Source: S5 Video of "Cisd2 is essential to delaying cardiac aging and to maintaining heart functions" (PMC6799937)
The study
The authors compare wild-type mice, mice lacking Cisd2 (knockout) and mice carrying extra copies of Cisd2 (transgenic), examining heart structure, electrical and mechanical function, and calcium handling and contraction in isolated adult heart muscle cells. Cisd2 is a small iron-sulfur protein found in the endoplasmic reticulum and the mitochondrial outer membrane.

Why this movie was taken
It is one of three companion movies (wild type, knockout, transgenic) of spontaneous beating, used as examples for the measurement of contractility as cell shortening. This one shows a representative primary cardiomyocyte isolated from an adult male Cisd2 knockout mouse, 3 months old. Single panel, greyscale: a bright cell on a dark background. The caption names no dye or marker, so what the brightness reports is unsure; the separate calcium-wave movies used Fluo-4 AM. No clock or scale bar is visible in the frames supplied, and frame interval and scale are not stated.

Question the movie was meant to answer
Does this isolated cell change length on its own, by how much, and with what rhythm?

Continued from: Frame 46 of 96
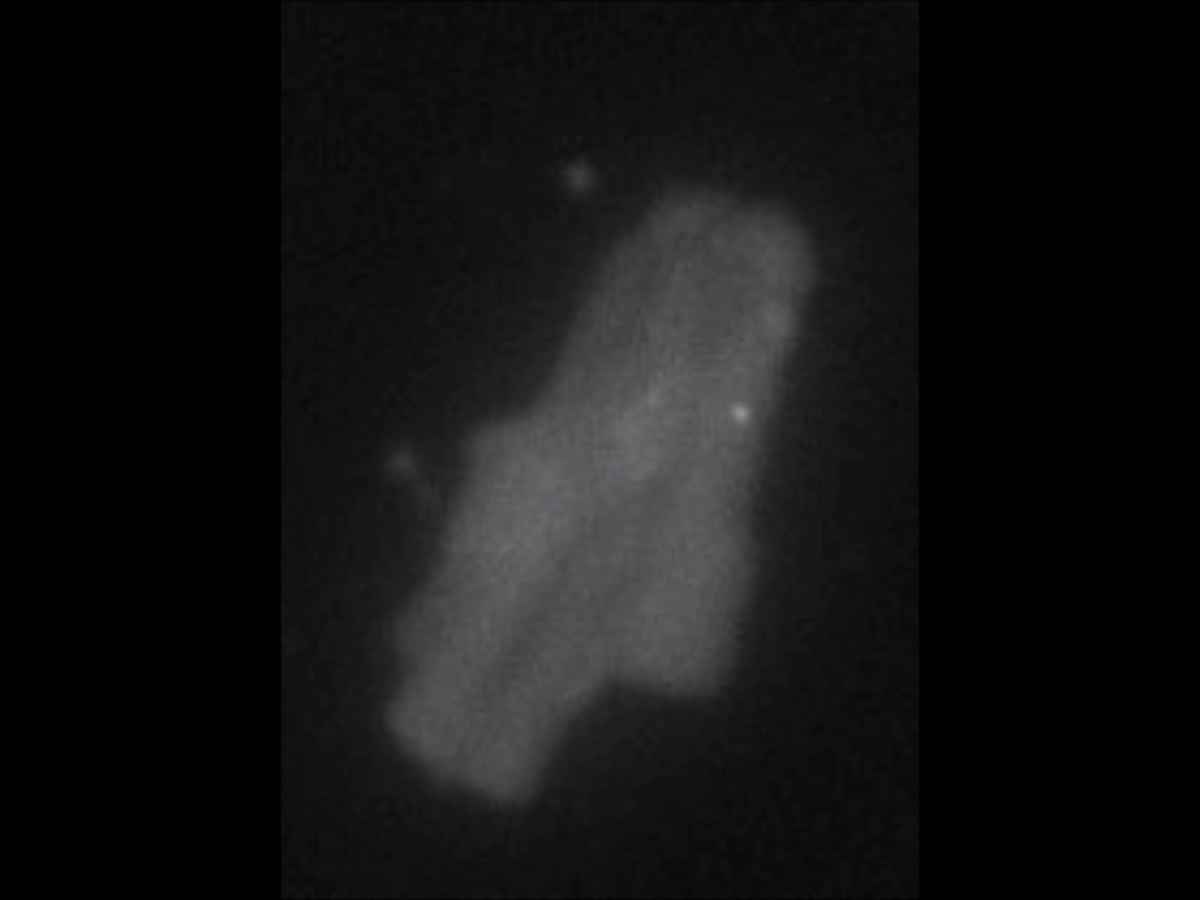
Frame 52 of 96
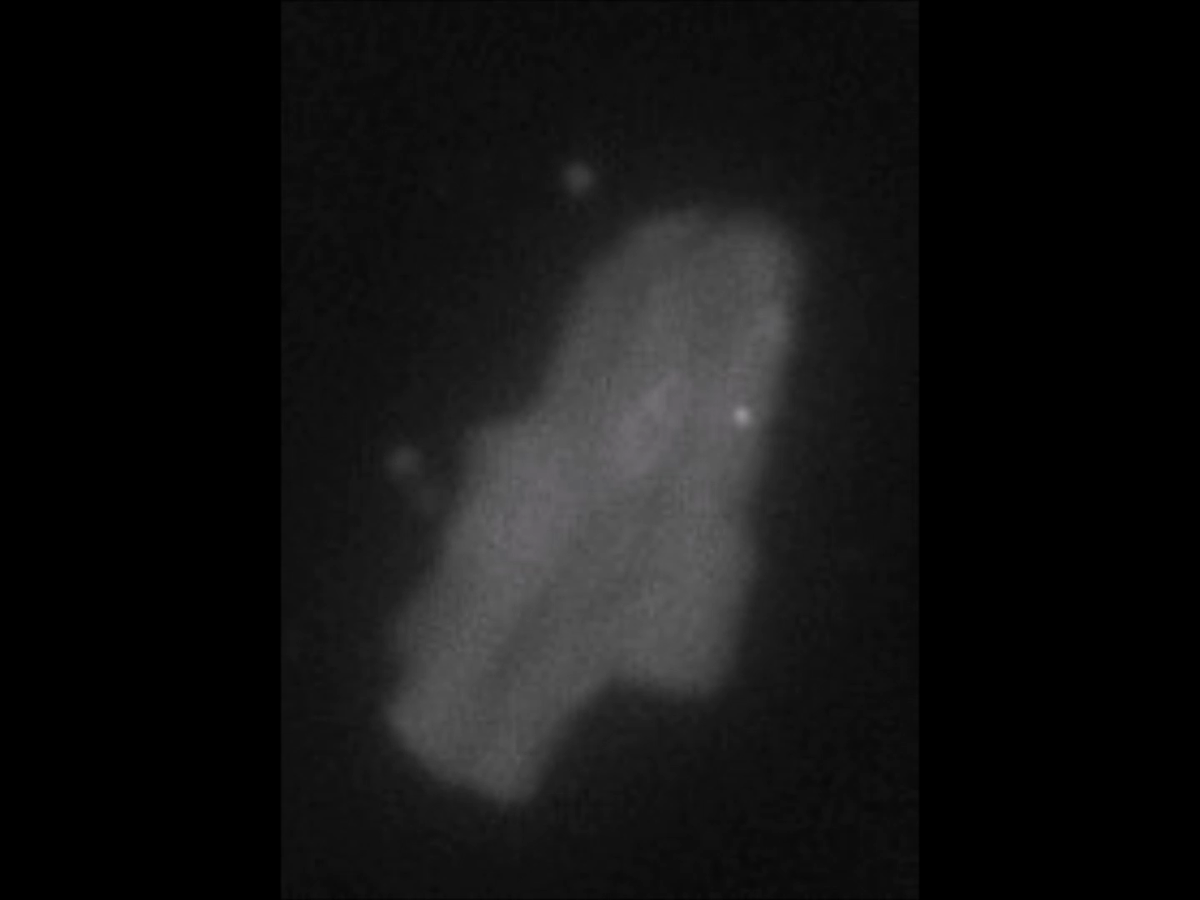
The far end of the knockout myocyte is contracting on its own, soon after the second beat and before any lasting rest. The un-notched end first leans slightly away from the bright spot's flank with almost no loss of length, then pulls in by about 2–3% of cell length and broadens. The spot and notched lobes stay put. The stretch beyond the spot has shortened by about 7% since the last lean, while the rest of the cell has not, so this looks like a regional contraction rather than a whole-cell beat.

That end also brightens by about 8%, as a shorter, thicker piece of cell would, and the broadening supports real shortening; the end tilting or lifting out of focus remains possible. The whole-cell signal is still raised, about 6% above the quiet phase. Residual or renewed calcium release in that end could therefore be the cause, as in overloaded myocytes, though the label is unnamed and no front is seen.

The lean resembles the one before the second beat, suggesting uneven activation or attachment. Only three new images separate this event from that beat, so activity is now far more closely spaced than in the quiet phase, but it cannot be attributed to Cisd2 loss from this cell alone.

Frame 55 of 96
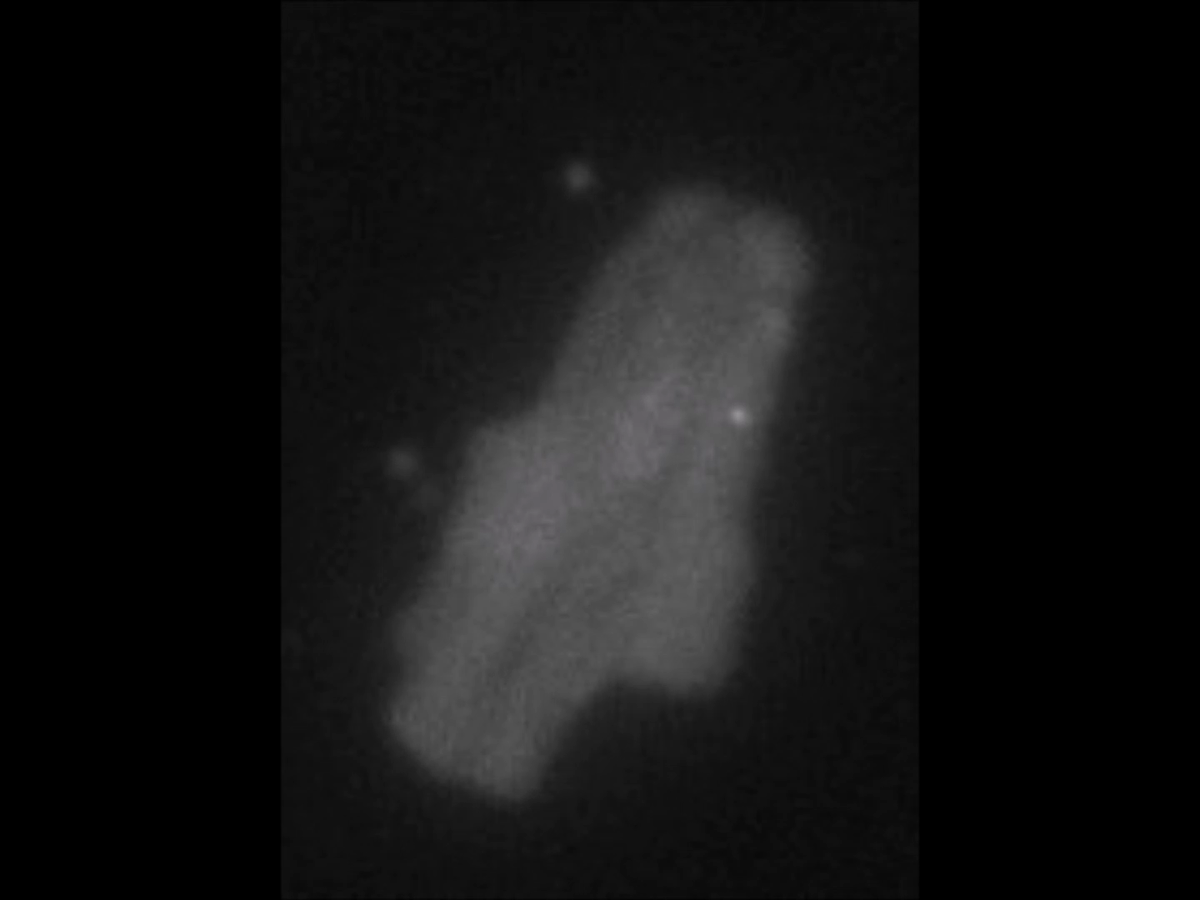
The far end of the knockout myocyte is re-lengthening, which completes a regional contraction rather than a whole-cell beat. The un-notched end pushes back out by about 2–3% of cell length and narrows, while the flank spot and notched lobes stay nearly in place, as they did when this end pulled in. Shortening and recoil thus both appear confined to the cell beyond the spot.

A plausible cause is calcium released from stores in that end and cleared before it recruited the rest, as an aborted wave does in other myocytes. No moving front is visible. The end dims as it re-lengthens, which thinning could explain, and tilting off the dish and settling back could also mimic this length change.

The cell stays about 1.5% short of its earlier resting length, and its whole-cell signal stays about 5% above it. Calcium may therefore still be raised between events, if the label reports calcium.

The interval holds one step after a repeated image, so a brief whole-cell peak could have been missed. This event should not yet count as a full beat when judging rhythm.

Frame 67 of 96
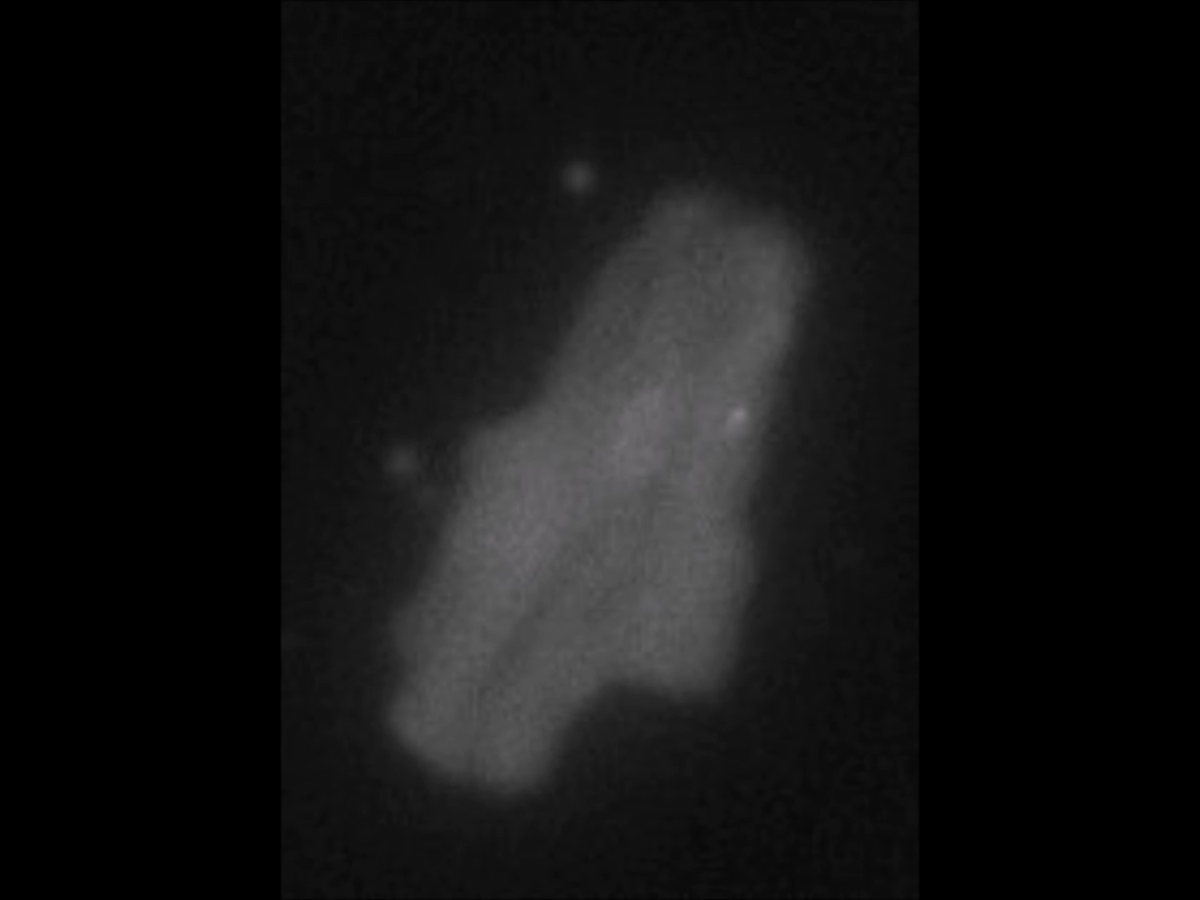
The knockout myocyte is shortening again in small steps instead of settling into rest. The un-notched end dips in by about 0.5%, recovers, then pulls in over two successive images. The cell ends about 3% shorter than its earlier resting length, having lost about 2% within this interval. The flank spot barely moves along the cell, so most of the loss lies beyond it, as in the previous event, although the notched end also draws in by about half a percent. Low, uneven calcium-driven tension would fit, as would tilting of the loose end.

By the end of the interval the flank spot is smeared and fainter and that flank has lost its fine detail. Nearby particles stay compact and in place, so the cell itself is probably moving or shifting in focus.

The whole-cell signal stays about 6% above the quiet phase without a bright band. If it is a calcium dye, that suggests calcium held above its resting level rather than a single passing wave. This restlessness contrasts with the earlier still phase, supporting sustained irregular activity but not a third full beat.

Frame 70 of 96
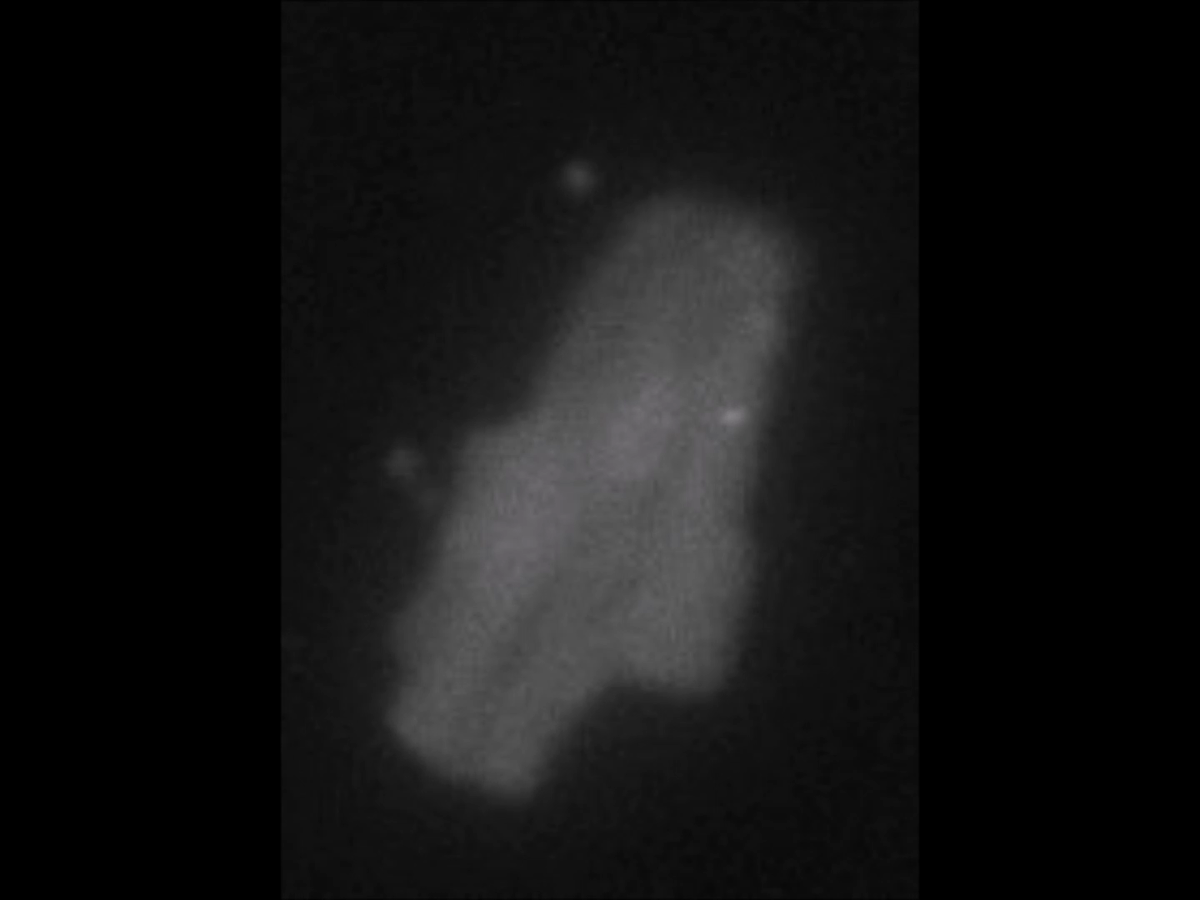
The knockout myocyte is bending while still partly contracted, probably because its sarcomeres are pulling unevenly across its width. The un-notched end swings away from the bright spot's flank by about 5% of the local width, softens at its tip and pulls in by about another 1%. The whole cell is now about 4% short of rest. The loss is greater beyond the spot, about 7% of that stretch, than in the rest of the cell, about 3%. That makes this a contraction weighted to the far end rather than a pure bend, although tilting off the dish could add to it.

The spot is smeared obliquely across the cell, which fits sideways motion during the exposure. The notched lobes stay slightly drawn in, so nothing here shows activity passing from that end toward the other.

The signal shifts toward the flank the cell leans to, while its whole-cell sum stays about 6% above the quiet phase. The lean itself explains the shift. No bright front crosses the cell, and the change arrives in one step after a repeated image, so the order of activation is unknown.

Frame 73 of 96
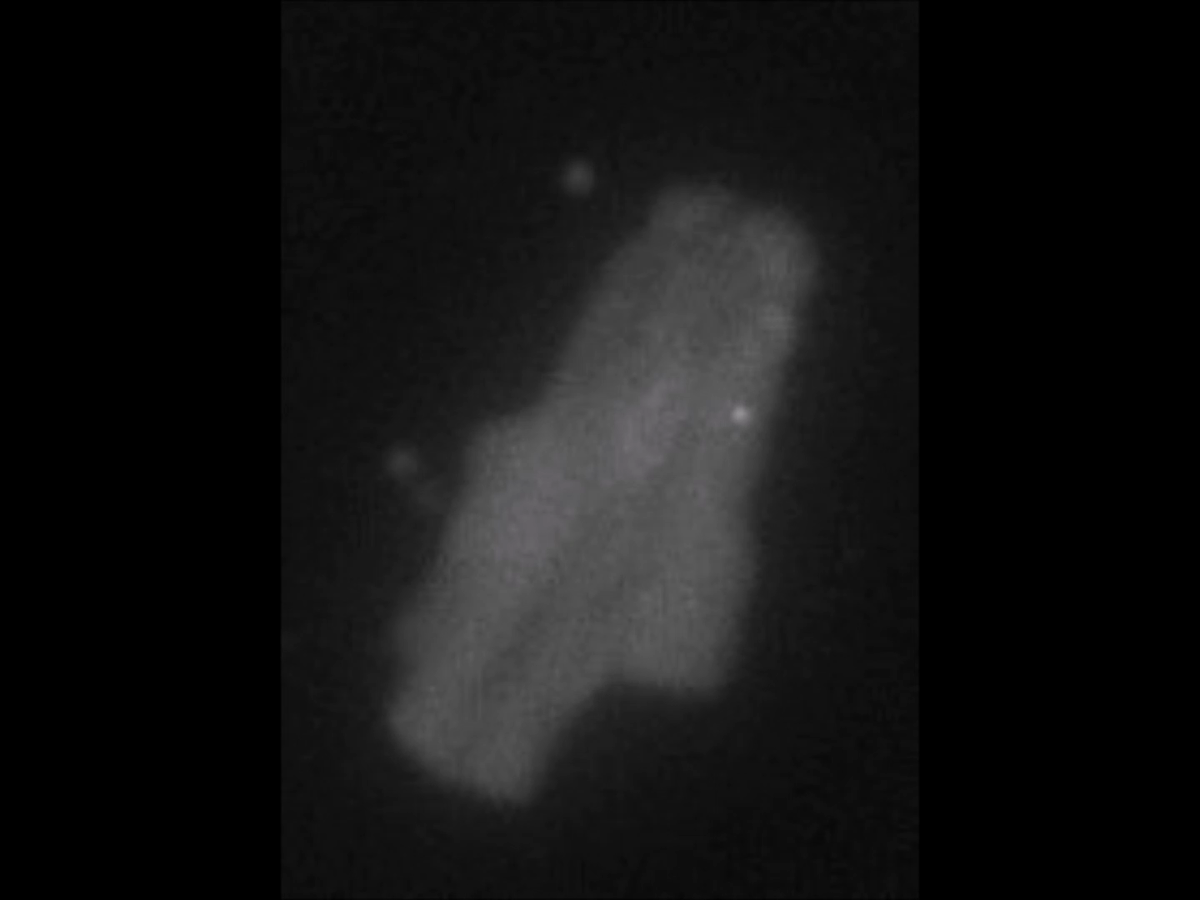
The knockout myocyte is straightening and relaxing. It regains about 3% of its length, leaving it only about 1% short of rest. The un-notched end swings back toward the bright spot's flank and pushes out, and the stretch beyond the spot recovers about 6% of its own length against about 2% for the rest of the cell. The notched lobes move out only slightly. The bend thus belonged to a shortening centred on the far end, much like the earlier far-end event, rather than to a whole-cell beat. Cross-bridges there have probably detached as local calcium was cleared, letting titin and other elastic elements restore the shape.

The spot is compact and the stepped tip distinct again, which fits slower motion or the end settling back into focus; tilting off the dish therefore remains an alternative.

The whole-cell signal falls by about 1.5% yet stays nearly 5% above the quiet phase, so recovery of length again runs ahead of recovery of signal. If a calcium dye is present, calcium has not fully returned to rest. The recovery comes in one step after a repeated image, so a brief contraction could have been missed.

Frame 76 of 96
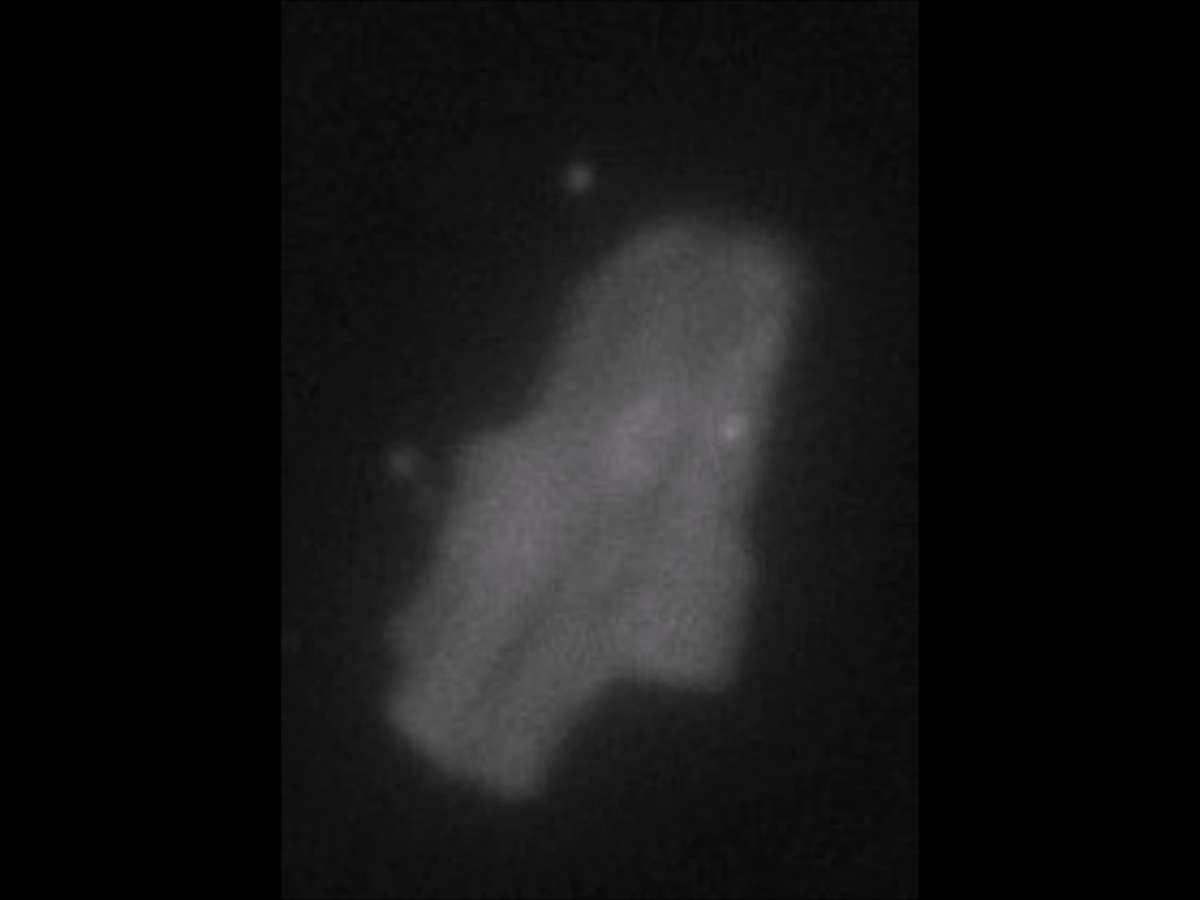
The knockout myocyte is contracting along its length again, probably its third whole-cell beat. The un-notched end pulls in by about 4–5% of cell length, the flank spot travels roughly half as far, and the notched end draws in by about 1%, more than in the second beat. The stretches beyond and below the spot are each about 6% shorter than at rest, so sarcomeres along the whole cell have been recruited, unlike in the far-end events. Tilting alone would not readily carry the spot and lobes along.

The spot is slightly smeared and the tip rounded and soft, so the cell could be near peak or already turning. Total shortening of about 6% below rest is therefore a minimum. The signal brightens evenly through the body of the cell and its whole-cell sum rises by about 3%. That is more than redistribution by thickening should give and fits a cell-wide calcium rise if the label is a calcium dye. No front shows whether store release or an action potential was the trigger.

The cell had straightened before contracting, so the earlier bend may have been a separate event. This beat comes about 11 new images after the second, against about 13 between the first two, with weaker regional contractions between. The whole-cell beats are too few to establish irregularity.

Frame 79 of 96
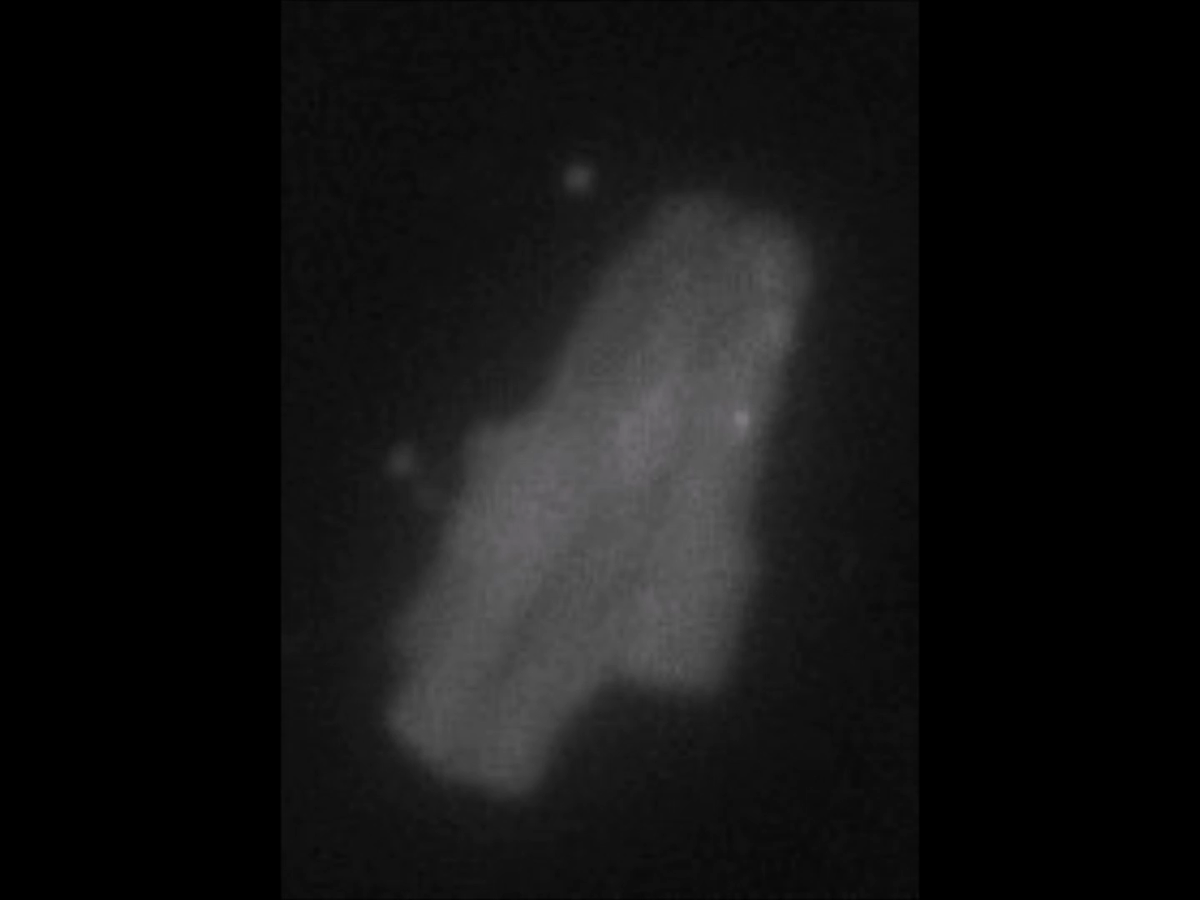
The knockout myocyte is relaxing from its third whole-cell beat, with cross-bridges presumably detaching as SERCA and the sodium-calcium exchanger clear calcium. The cell regains about 3% of its length: the un-notched end pushes back out, the flank spot follows by about half to two-thirds of that distance, and the notched end moves out by about half a percent. This mirrors the shortening just before it, supporting a beat shared along the cell rather than another far-end event. The cell is still about 3% short of rest, so relaxation is only about half complete.

The tip is becoming stepped again and the spot less smeared, which fits slower motion or a return to focus. The signal dims through most of the cell and its whole-cell sum falls by about 3%, to about 4% above the quiet phase. Thinning alone should not lower the sum, so this fits falling calcium if the label is a calcium dye.

The recovery comes in one step after a repeated image, so the peak may again have been missed, and neither relaxation speed nor any slowing from Cisd2 loss can be judged.

